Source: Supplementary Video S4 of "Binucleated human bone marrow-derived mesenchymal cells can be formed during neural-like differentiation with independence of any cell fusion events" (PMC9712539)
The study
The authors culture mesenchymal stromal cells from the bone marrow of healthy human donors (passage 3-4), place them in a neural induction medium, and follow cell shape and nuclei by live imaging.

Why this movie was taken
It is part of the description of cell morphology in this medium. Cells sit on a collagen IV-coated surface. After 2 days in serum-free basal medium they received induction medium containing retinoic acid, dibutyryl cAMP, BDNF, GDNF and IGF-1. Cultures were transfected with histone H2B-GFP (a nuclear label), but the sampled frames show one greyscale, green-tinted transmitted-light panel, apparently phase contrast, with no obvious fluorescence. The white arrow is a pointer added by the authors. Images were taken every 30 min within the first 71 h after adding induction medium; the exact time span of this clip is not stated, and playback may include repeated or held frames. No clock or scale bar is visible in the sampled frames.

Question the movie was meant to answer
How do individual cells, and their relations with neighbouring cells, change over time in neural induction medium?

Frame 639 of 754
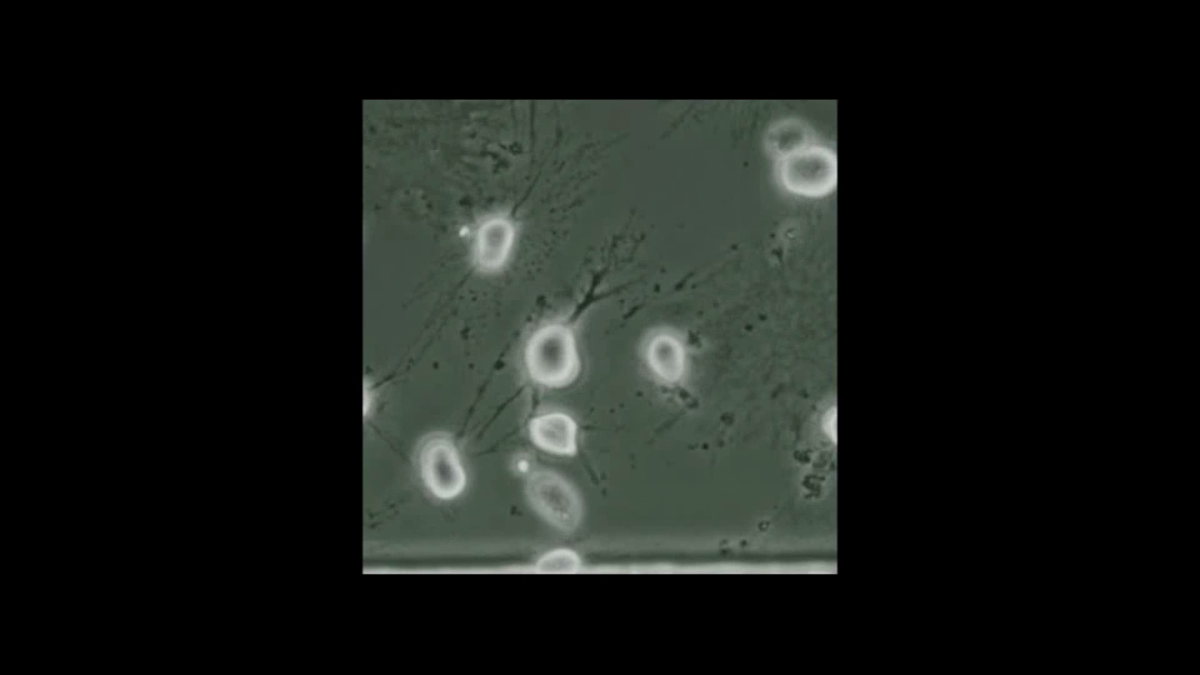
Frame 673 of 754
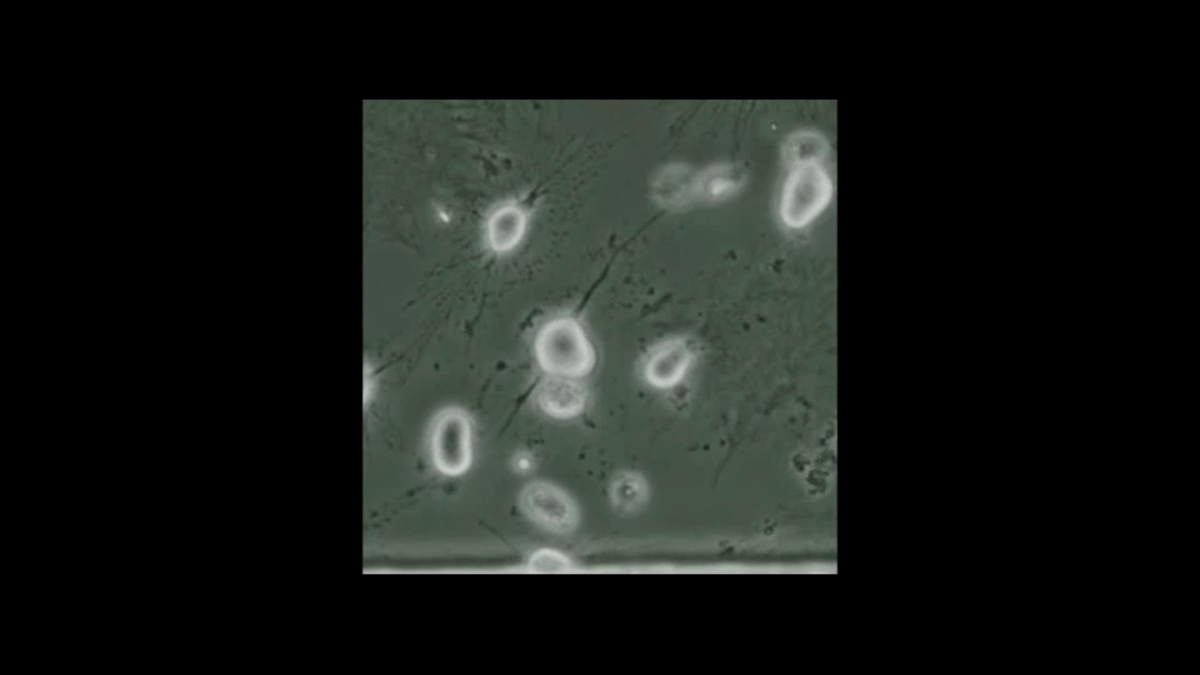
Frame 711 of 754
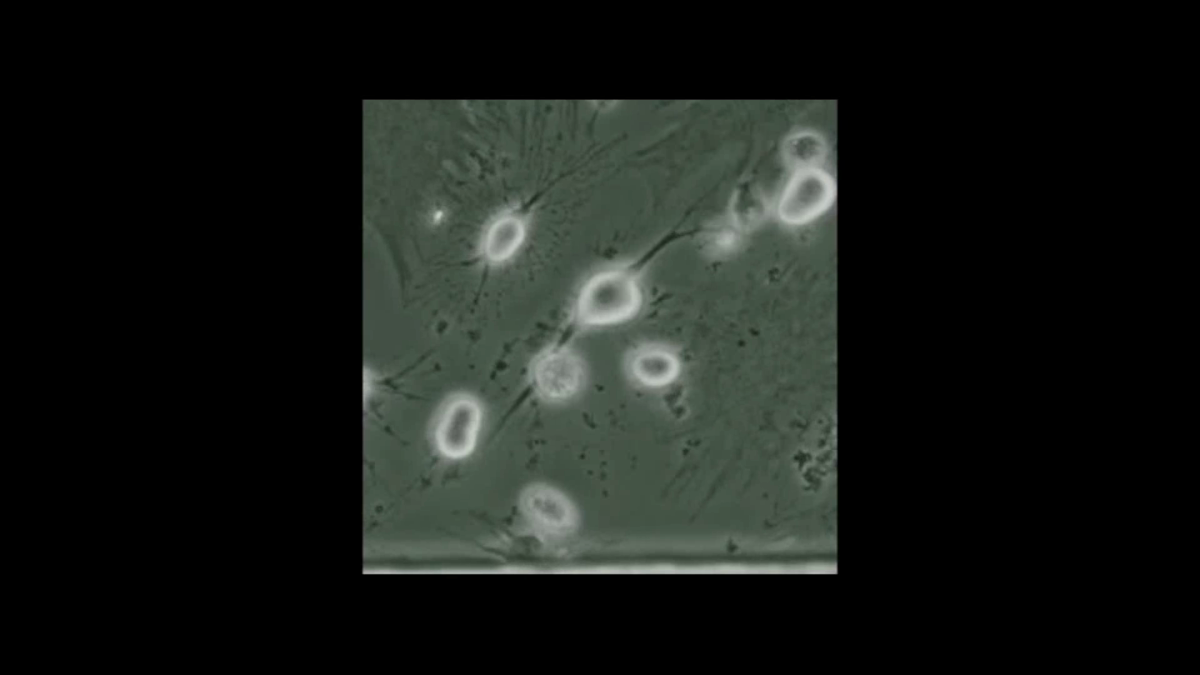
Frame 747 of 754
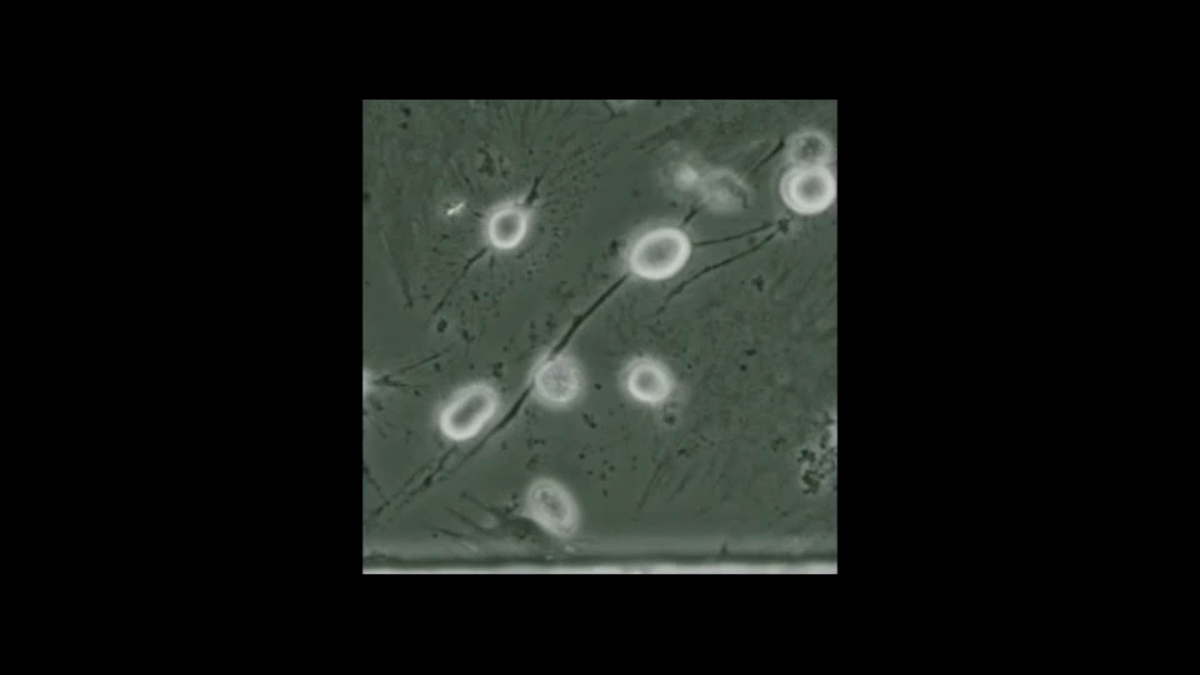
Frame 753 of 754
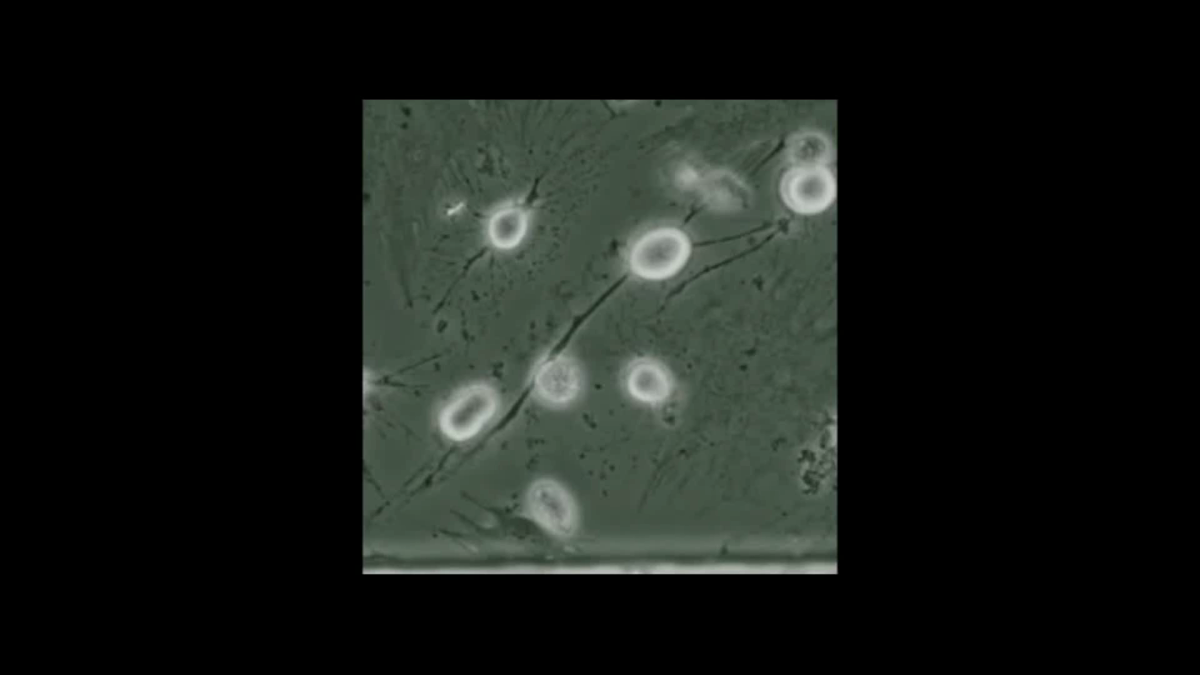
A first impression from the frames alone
The arrowed cell swaps front and rear and travels in jumps toward its branch point. Seen: the former rear arm becomes dominant, the body advances about a body length, then later slips back and jumps to the fork while the other arm stretches into a long trail. Established: saltatory body movement occurs in migrating neurons, but mesenchymal cells can also move by traction and rear release. Inference: competing tension in two anchored arms decides direction. The reversal also follows contact with a pale body on the former front side, so contact-driven repolarisation is possible.

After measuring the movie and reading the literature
Two-armed cell reverses and lurches to its fork
One bone-marrow cell in neural induction medium, strung between two thin arms, turned around and moved its body back along the opposite arm in uneven steps and slips until it reached the point where that arm forked; why it turned is not known.

What cannot be tested comes first: nothing in this movie reports force, myosin, adhesion or the nucleus, and images are 30 min apart. The cause is open, and 'jump' means only unequal displacement per image. The case is one reversal in one cell; the figure of this movie, Fig. S4, could not be displayed.

The arrowed cell starts as a spindle, rounds up, then grows two arms along its original axis. The file holds 91 distinct images, each shown for 8-10 playback frames, without drift.

The observation is right, with one correction: the turn comes earlier, at f647. Until then the body travels to the lower left. It then returns along the other arm: small steps, +42 px at f707, slips of 22 and 5 px, and +71 px at f731, more than its 57 px width. None of four neighbours exceeded 25 px, and the same cell while round never exceeded 13 px. Four of its steps clearly exceed all controls; the slip-back alone does not. Before the last large step the upper-right arm forks; afterwards the body sits where the fork was, and the other arm is a long trail.

One cell in S3 also moves to its fork (39 and 26 px), slips back 26 px, and later moves +52 then -41 px. It does not reverse. Across both cells, 2 of 6 large directed moves ended at a fork, so fork-seeking is not a rule. S14 appears to show the same field as S3 and is no second repeat.

The best reading of the steps is familiar: extend an arm, then haul the body along it against an anchored rear arm. Measured arm reach rises before the first large return step, and slip-backs suit elastic load. Against it, the body had begun to retreat before the new front arm lengthened, and the largest step had no rebound. So competing tension is not shown to choose the direction. The turn coincides with the neighbour ahead becoming pale and granular while touching the cell. Contact or neighbour death could be the trigger, but it is one event, and the pale body then moves with the cell, unlike simple repulsion. Loss of lower-left branches is about as plausible.

The text and legends read describe neurite growth and connections here, and migration only for rounded cells. Stepwise movement and polarity reversal are established in migrating neurons, and discontinuous movement in fibroblasts (abstract). This is a small new case of a known kind, and not evidence that the cells are neuronal.

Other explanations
1. Contact-triggered repolarisation as trigger of the turn (about 35%). For: the neighbour ahead is bright at f639 and a pale granular body lies in its place, touching the arrowed cell, at f647, the turning point. Against: 1 event; its death is judged by appearance only (brightness boxes were uninformative); the pale body then shifts about 50 px up the field with the cell over f647-697, which simple repulsion would not predict.
2. Mechanical release of SW branches letting the NE arm recoil (about 30%). For: SW branches thin over f631-665. Against: the SW arm remains a straight trail to the end.
3. Spontaneous oscillation along an old footprint (about 25%). For: the axis matches the spindle cell at f1, and the cell drifted 67 to 134 px along it while round. Against: no large single steps then.
4. Artefact (drift, splice, held frames): <3% for the displacement. But 30-min sampling cannot separate a true jump from a smooth glide within one interval; 'jump' means only unequal displacement per image.
5. Neuronal nucleokinesis: not testable in S4 (no nuclear label). In S14 the nucleus of the S3 cell stays inside the round body, so whole-body movement is what is seen.

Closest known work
Nearest opened: PMC7490296, review: neurons move by leading-process extension then body translocation, with process tension and adhesion release. Same two-step logic; neurons, not stromal cells.
PMC10695954 (opened): cortical interneurons reverse polarity when a new branch from the soma is selected and the old leading process retracts. Here an existing trailing arm is re-used and the old leading arm persists as a trail.
PMC7642122 (opened): interneuron leading-process branching and nucleokinesis.
PMC8187441 (passages opened) and PMC10848534 (passages opened), same group: neurite growth and nuclear movement in these cells; no stepwise movement or reversal in the passages read.
Not opened, abstracts only: PMC4761371 and PMC4552721 (contact inhibition of locomotion); PMC10881163 (discontinuous fibroblast migration with abrupt tail retraction).
Left as new: only the description in induced stromal cells, of one reversal in one cell and stepwise movement to a fork in two cells.

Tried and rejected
Stage drift and splices: rejected. Fusing of arrowed cell and pale body in low-threshold segmentation was fixed with a higher threshold. A first S3 track locked onto a neighbour; redone, it agrees at three thresholds. Locating S4 inside S1 failed (correlation 0.44 or less). S14 was not counted as a repeat because it appears to be the S3 field. Brightness of the dying neighbour in fixed boxes was uninformative. Fork-seeking as a general rule is not supported (2 of 6 large moves). Searches found no report in induced stromal cells, but they cover only titles and abstracts.

